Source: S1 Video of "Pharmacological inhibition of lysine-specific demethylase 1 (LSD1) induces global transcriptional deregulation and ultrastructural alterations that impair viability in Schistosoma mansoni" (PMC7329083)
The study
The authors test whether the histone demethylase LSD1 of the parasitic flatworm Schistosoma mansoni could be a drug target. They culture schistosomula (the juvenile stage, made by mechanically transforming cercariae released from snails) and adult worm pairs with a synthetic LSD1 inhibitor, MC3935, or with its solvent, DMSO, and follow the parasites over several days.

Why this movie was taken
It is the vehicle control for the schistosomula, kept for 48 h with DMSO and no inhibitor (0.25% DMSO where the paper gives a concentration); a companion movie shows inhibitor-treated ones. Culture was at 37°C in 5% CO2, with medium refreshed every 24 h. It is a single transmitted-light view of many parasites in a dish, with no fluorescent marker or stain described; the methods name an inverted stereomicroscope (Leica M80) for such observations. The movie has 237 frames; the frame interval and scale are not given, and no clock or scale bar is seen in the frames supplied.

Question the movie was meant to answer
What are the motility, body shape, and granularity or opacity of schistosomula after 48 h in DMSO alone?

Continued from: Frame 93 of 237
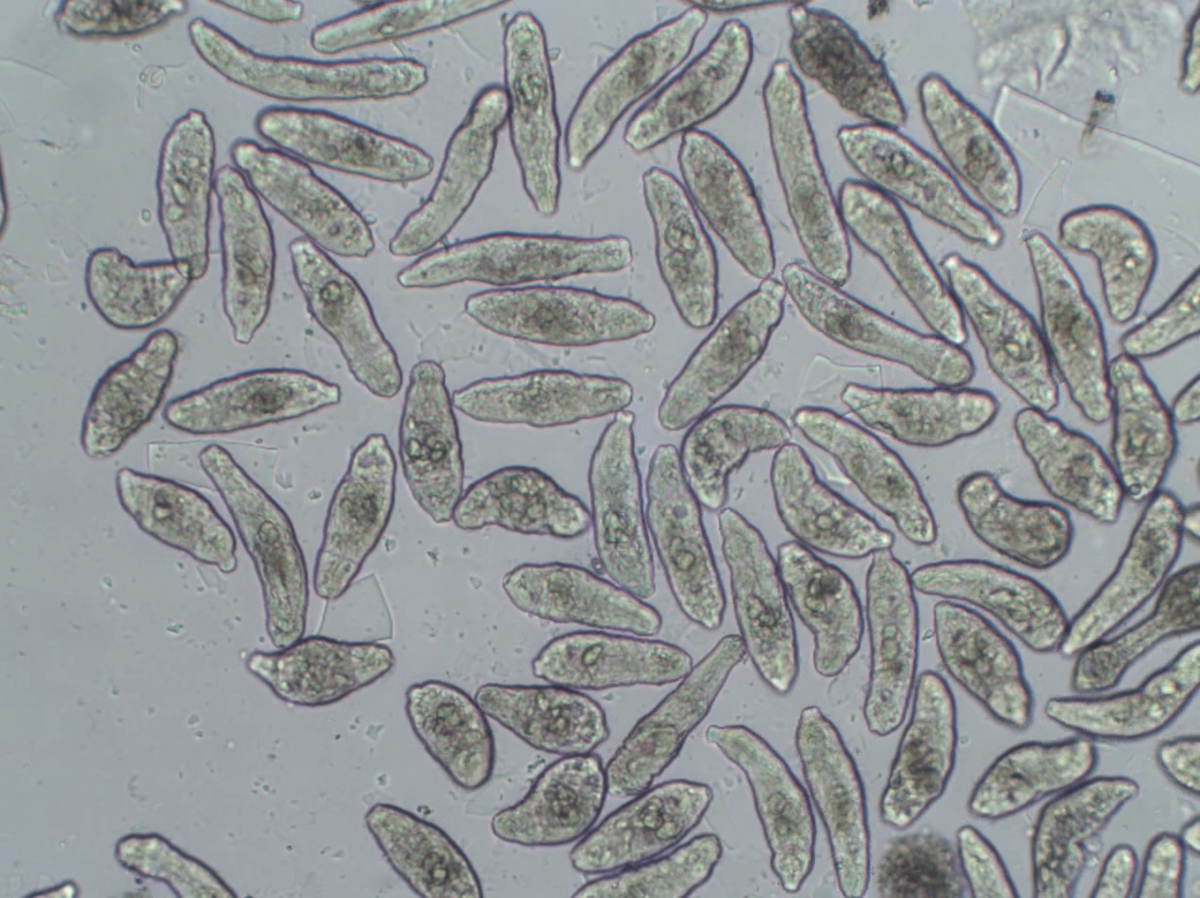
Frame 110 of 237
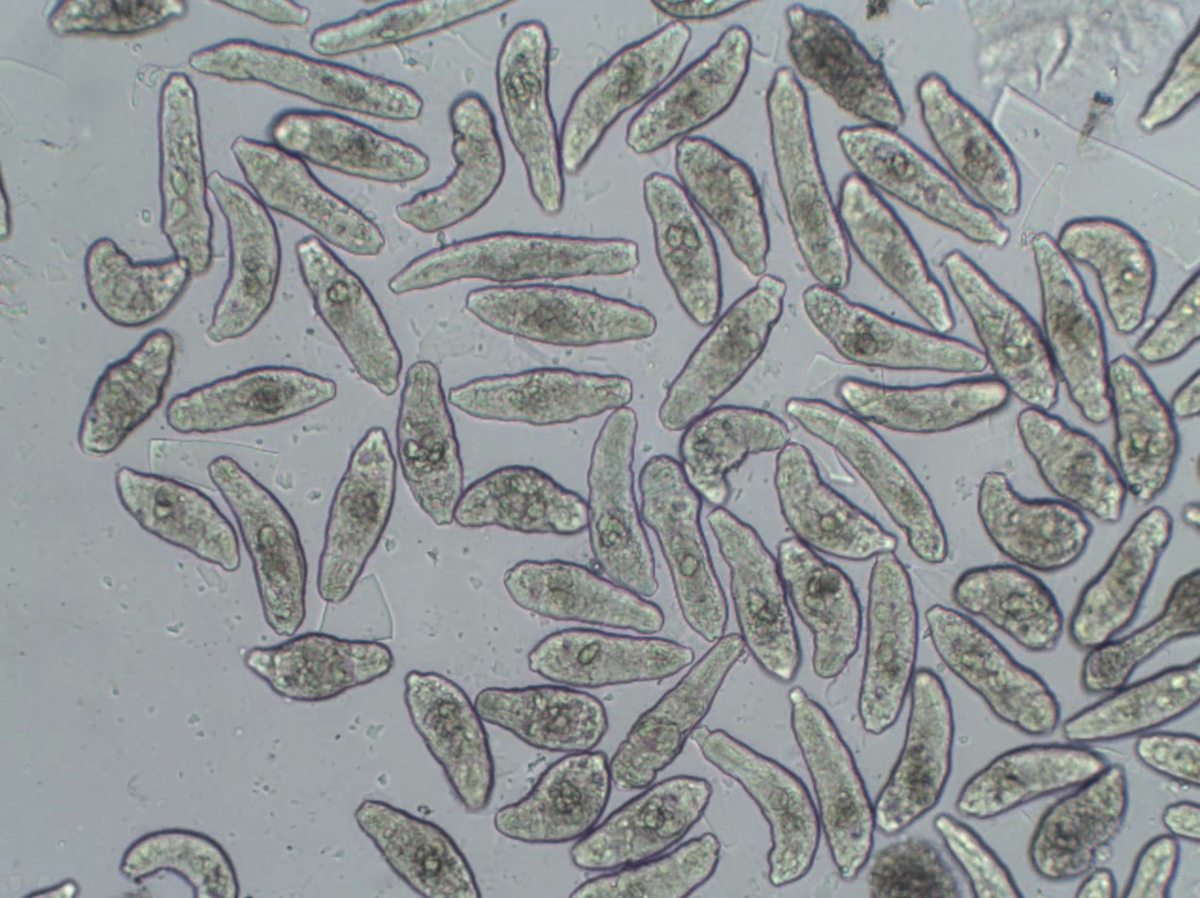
The worms are using the narrow end as a separately controlled part of the body. Near the bottom of the crowd, a slender worm shortens abruptly, leaving a blunt end, pushes a small nipple-like tip out of it, then re-extends the body behind it to nearly its former length. The right-hand hooked worm likewise pushes out a tip while its body stays compact. This is probably the muscular anterior organ (the forming oral sucker) protruding, although head and tail cannot be told apart with certainty here.

Between these two, three neighbours are slender together, then shorten late, two of them into plump bodies. Contact might coordinate them, but chance overlap is as likely, because a worm just above lengthens meanwhile. Elsewhere two worms curl, one near the top and one at the lower left.

Active outlines remain continuous. The dark upper worm is unchanged, and the constricted right-edge worm shifts slightly without a clear contraction cycle.

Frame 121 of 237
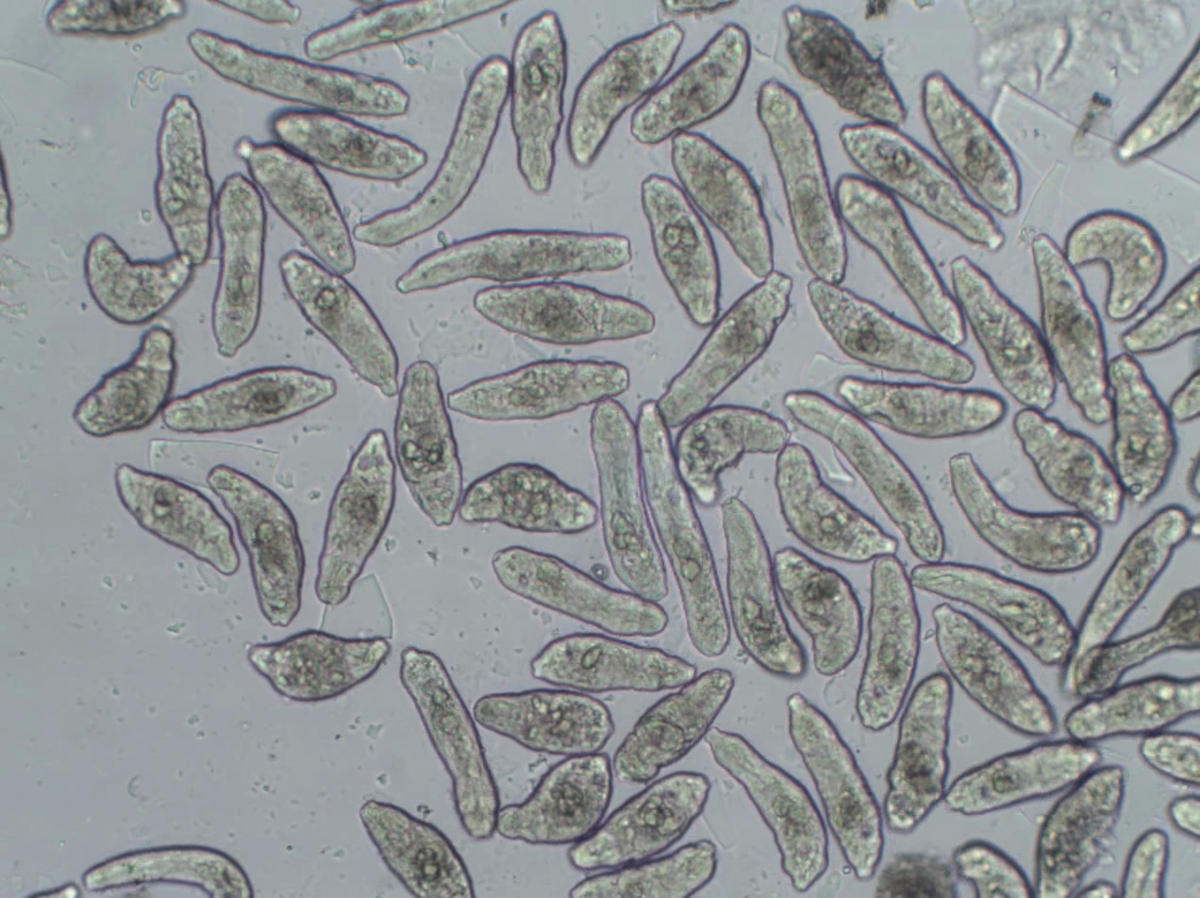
The worms lengthen mostly from one end, probably because circular muscle squeezes tissue forward region by region while the longitudinal muscle there relaxes. On the right, a plump oval worm pushes out its narrow end gradually while its broad, granular end follows little, and the hooked worm above it, which had protruded only a tip, now extends that whole end. Beside them, another worm draws its lower end into a fine taper. Near the top, a bent worm uncurls into a long, slender body and then holds that length, and a central worm that had shortened stretches back into a rod. The newly extended regions look paler, as expected when contents spread out.

Contraction continues elsewhere: near the bottom right, one worm thrusts out a thin tip and withdraws it within the interval, while a slender worm at lower centre shortens. Each extension still runs on its own schedule.

The dark upper worm is unchanged; the constricted right-edge worm is now partly overlapped by its stretching neighbour, so its small apparent change is inconclusive.

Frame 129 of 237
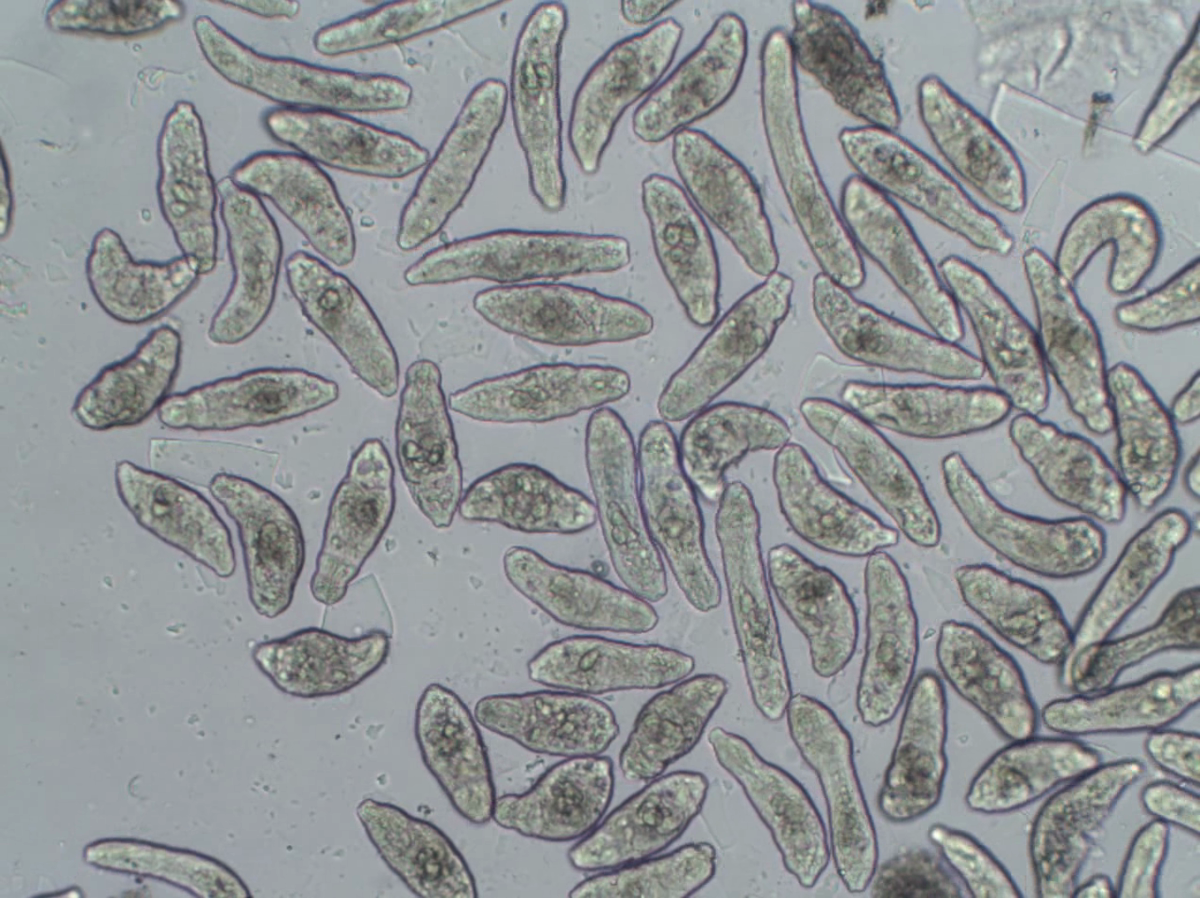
The narrow end that pushes out first is also withdrawn suddenly, so these worms use it as a retractile probe. At lower centre, one worm first thickens at its broad end while the other stays tapered, then pulls the taper in abruptly and becomes a plump oval. A long-tapered worm on the right does the same at about the same time, probably through longitudinal contraction at that end.

Elsewhere a constriction appears to travel. Near the bottom, a worm draws its end into a thin neck, then the tip refills into a knob while the waist lies farther back, as expected if a ring of circular contraction moves along the body. Just above it, a worm lengthens steadily and its dense patch spreads out. Near the top, another pushes out a small tip before its body follows.

That long worm now touches the dark upper one, whose slight shift may be passive; neither it nor the constricted right-edge worm shows a clear cycle.

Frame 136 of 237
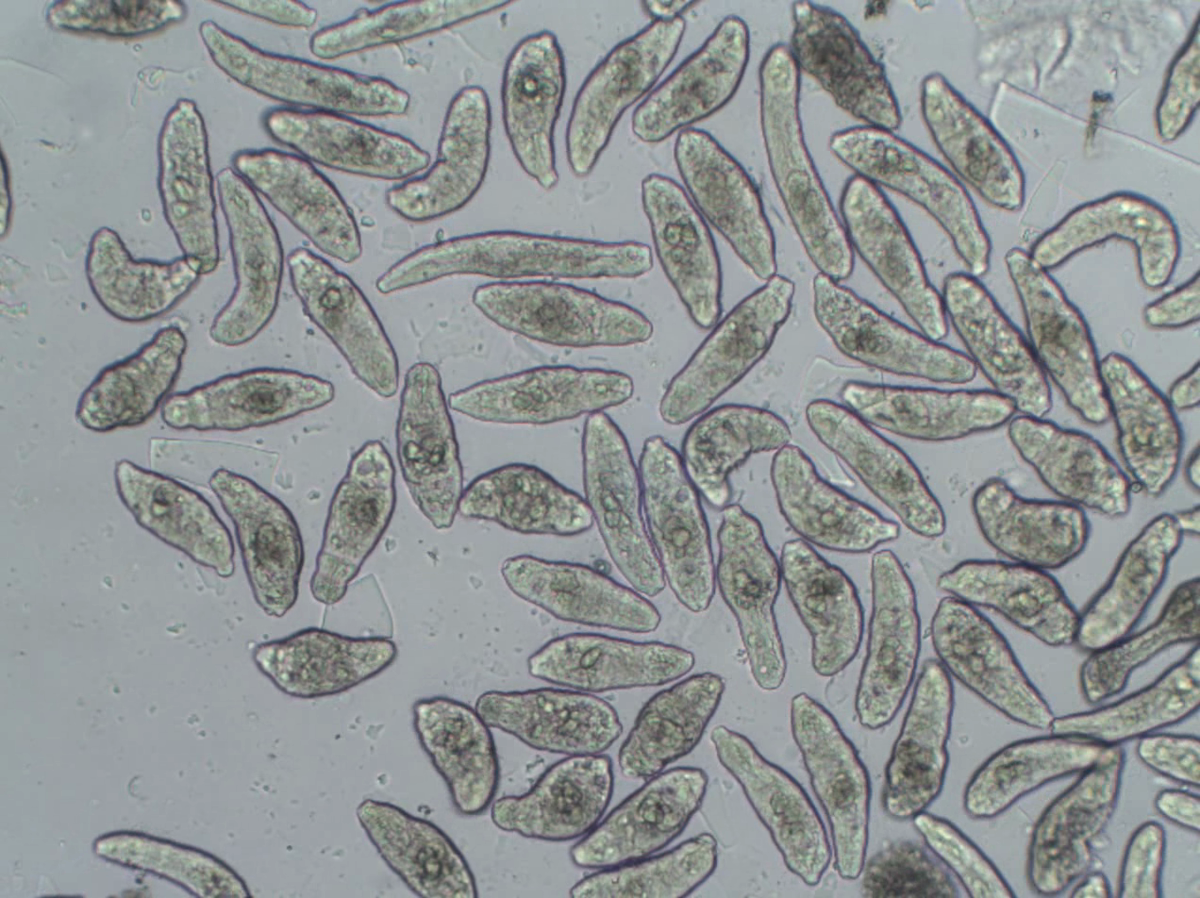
The worms are redistributing tissue by contracting one end while the other stays narrow. At lower centre, a long rod fills its upper part into a broad body, its dark patch compacting, while its lower end stays a thin stalk; probably longitudinal muscle shortens the front of this region while circular tone holds the rest. Just below it, the worm with the waist smooths into an even spindle, so that constriction was also temporary.

Timing differs among animals. On the right, a crescent-shaped worm holds almost still, then collapses abruptly into a compact bean, with denser contents, as a burst of longitudinal contraction would produce. Near the top, one worm shortens early, keeps a narrow tip and partly re-extends, while its neighbour bends gradually into a J. The right-hand hook opens into a wide arc, and a central worm stretches and tapers.

A retreating neighbour uncovers the constricted right-edge worm, whose waist persists; its slight shift could be passive. The dark upper worm remains unchanged.

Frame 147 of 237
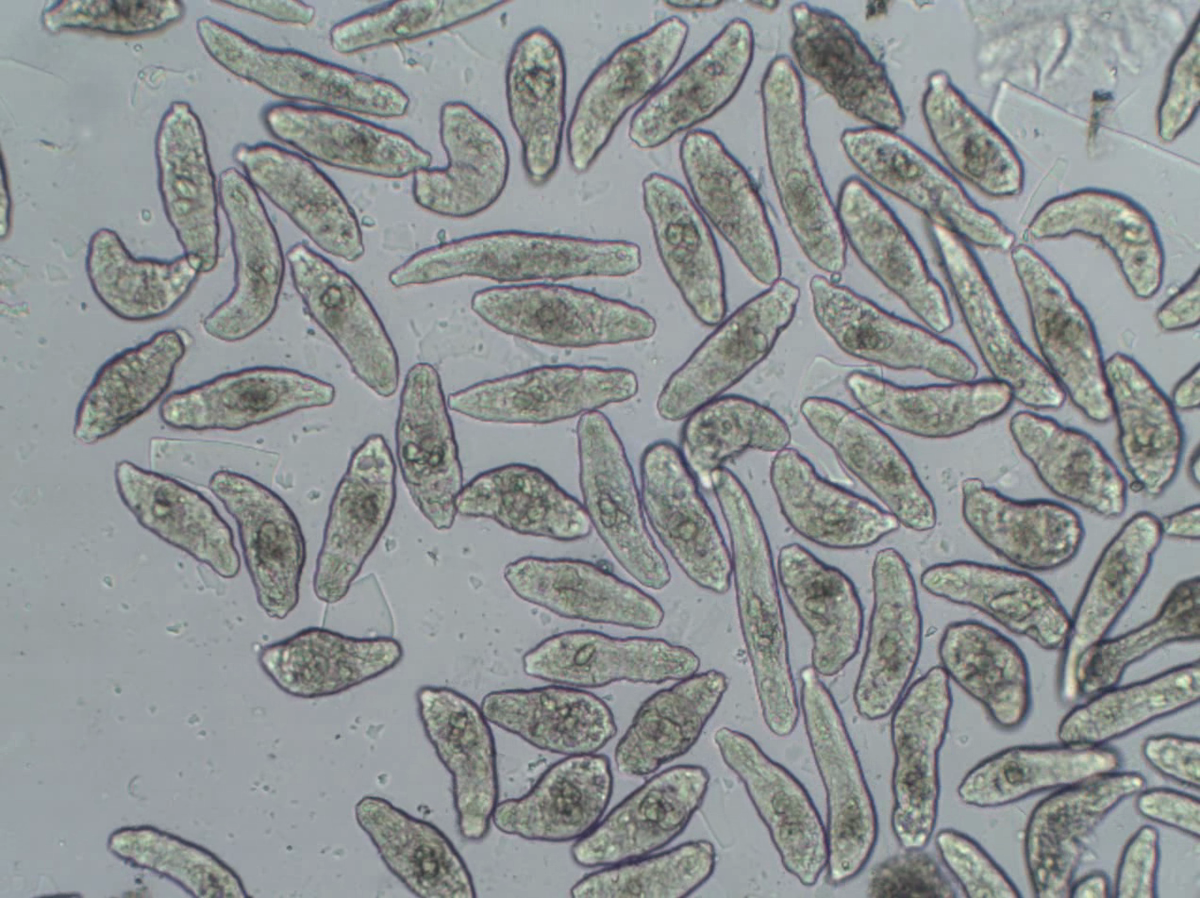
Longitudinal muscle can act much faster than the extensions seen here. On the right, a spindle-shaped worm changes little for the first half, then lengthens by about a sixth in the last few frames as it pushes between two neighbours, probably as circular muscle squeezes it. Further down, another stays long and tapered, then loses a third of its length within two frames, collapsing into a compact, granular bean, as a burst of longitudinal contraction would produce.

At lower centre, the worm with the thin stalk redistributes its tissue early into a long, even rod, then holds that length; its dense patch spreads and pales. So the broad-fronted shape was another reversible posture.

Tip protrusion has variable outcomes. Near the bottom, one worm pushes out a small tip and its body follows into a taper, whereas the formerly hooked worm on the right protrudes a tip but stays plump, suggesting that the narrow end can act independently.

Active outlines remain continuous. The dark upper worm and constricted right-edge worm still show no clear cycle.

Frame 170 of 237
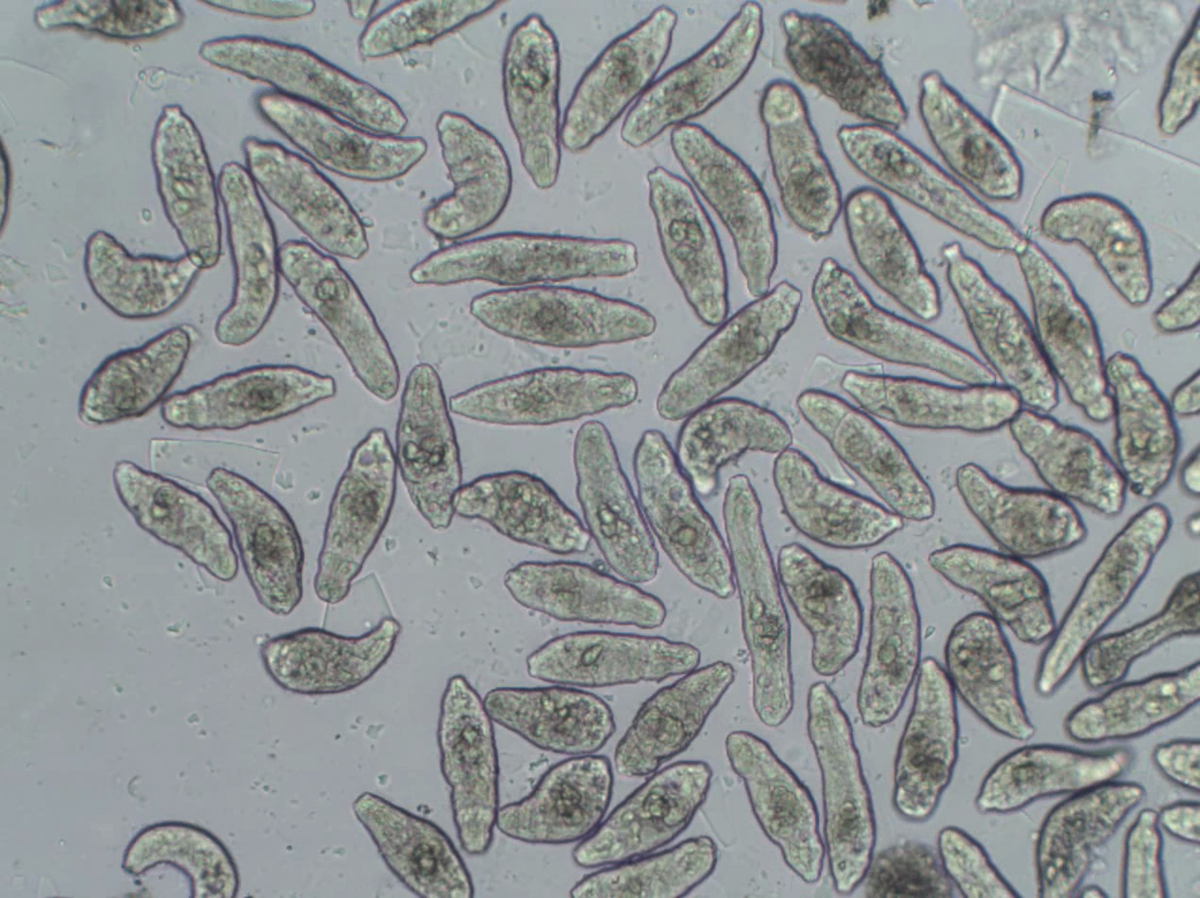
One-sided contraction reaches its extreme early in this interval. Near the top, the C-shaped worm closes into a disc with its ends tucked together, then reopens to a C within a few frames, so even this coil is a brief, reversible posture.

On the right, the worm that had just collapsed into a bean runs through a cycle: it draws out a taper, fills that end into a body about a third longer, shortens gradually back to a compact shape, then pushes the taper out again. Its neighbour above, which had protruded only a tip, merely draws its narrow end into a teardrop, so a tip probe need not lead to full extension. Just below, a tapered worm shortens to an oval, fastest at the end, stays compact, then thrusts its narrow end out again, probably as longitudinal muscle there relaxes.

Others act late. A long worm beside them shortens and bends, its body wall folding on the inner side; one at the lower left curls into a C, and a spindle near it bends only its narrow end, pointing to local one-sided contraction.

Outlines of active worms stay continuous without lasting darkening. The constricted right-edge worm keeps its waist, and the dark upper worm shows no clear cycle.

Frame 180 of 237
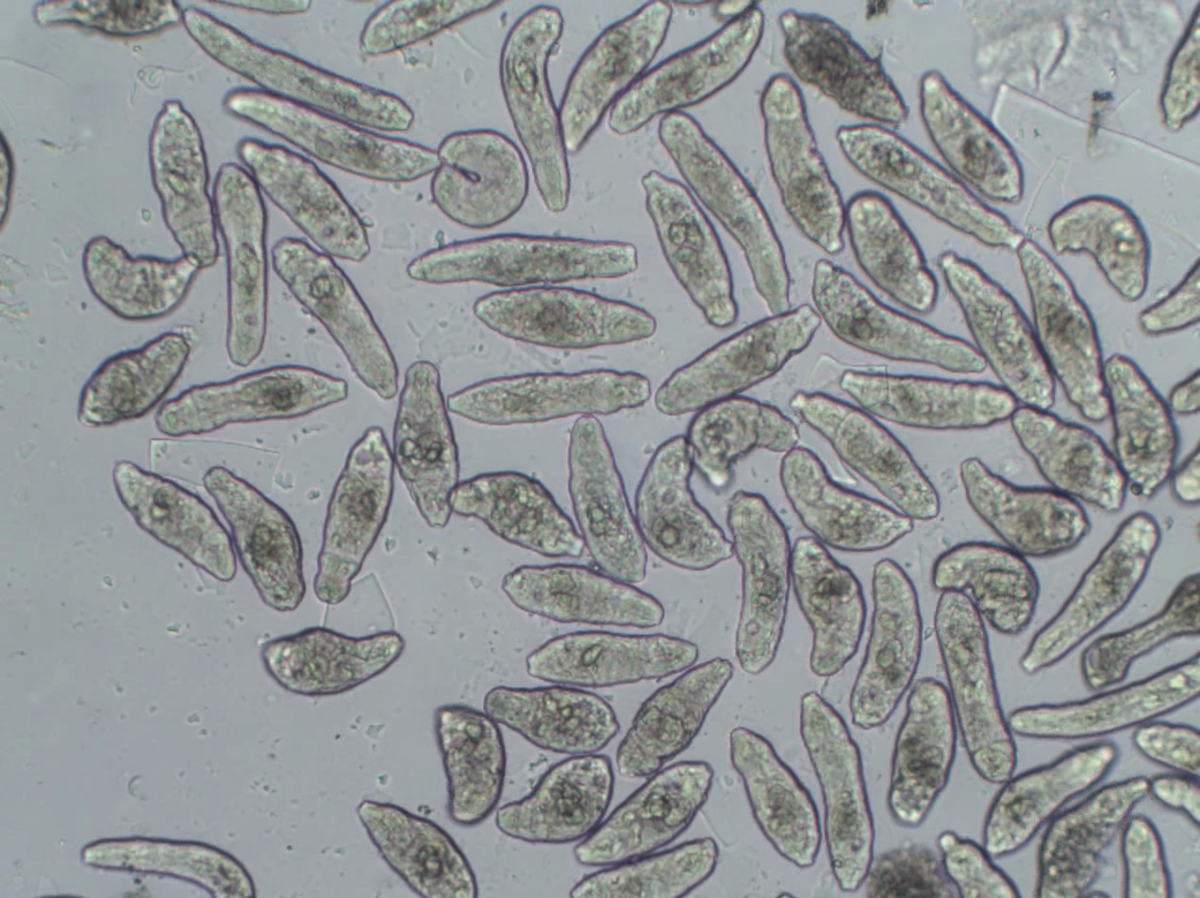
The worms' longitudinal muscle can repeat even its most extreme bend. Near the top, the C-shaped worm that had coiled and reopened tightens again, then late in the interval closes once more into a disc with its ends tucked together, while its neighbour's tip reaches it. One-sided contraction probably drives the coil; whether touch contributed is unclear. Its contents look pale and even although it is compact, so posture alone does not set opacity; how the contents are distributed probably matters too.

Toward the lower right, a compact oval worm fills its tapered end and becomes an even, blunt rod, its dense granules spreading out, while the worm just above it shortens and folds into a hook. The lower-left C opens early into a slender body. In the centre, one worm draws out a curved taper and withdraws it, completing a short probe.

Active outlines remain continuous despite these strains. The dark upper worm and constricted right-edge worm still show no clear cycle.

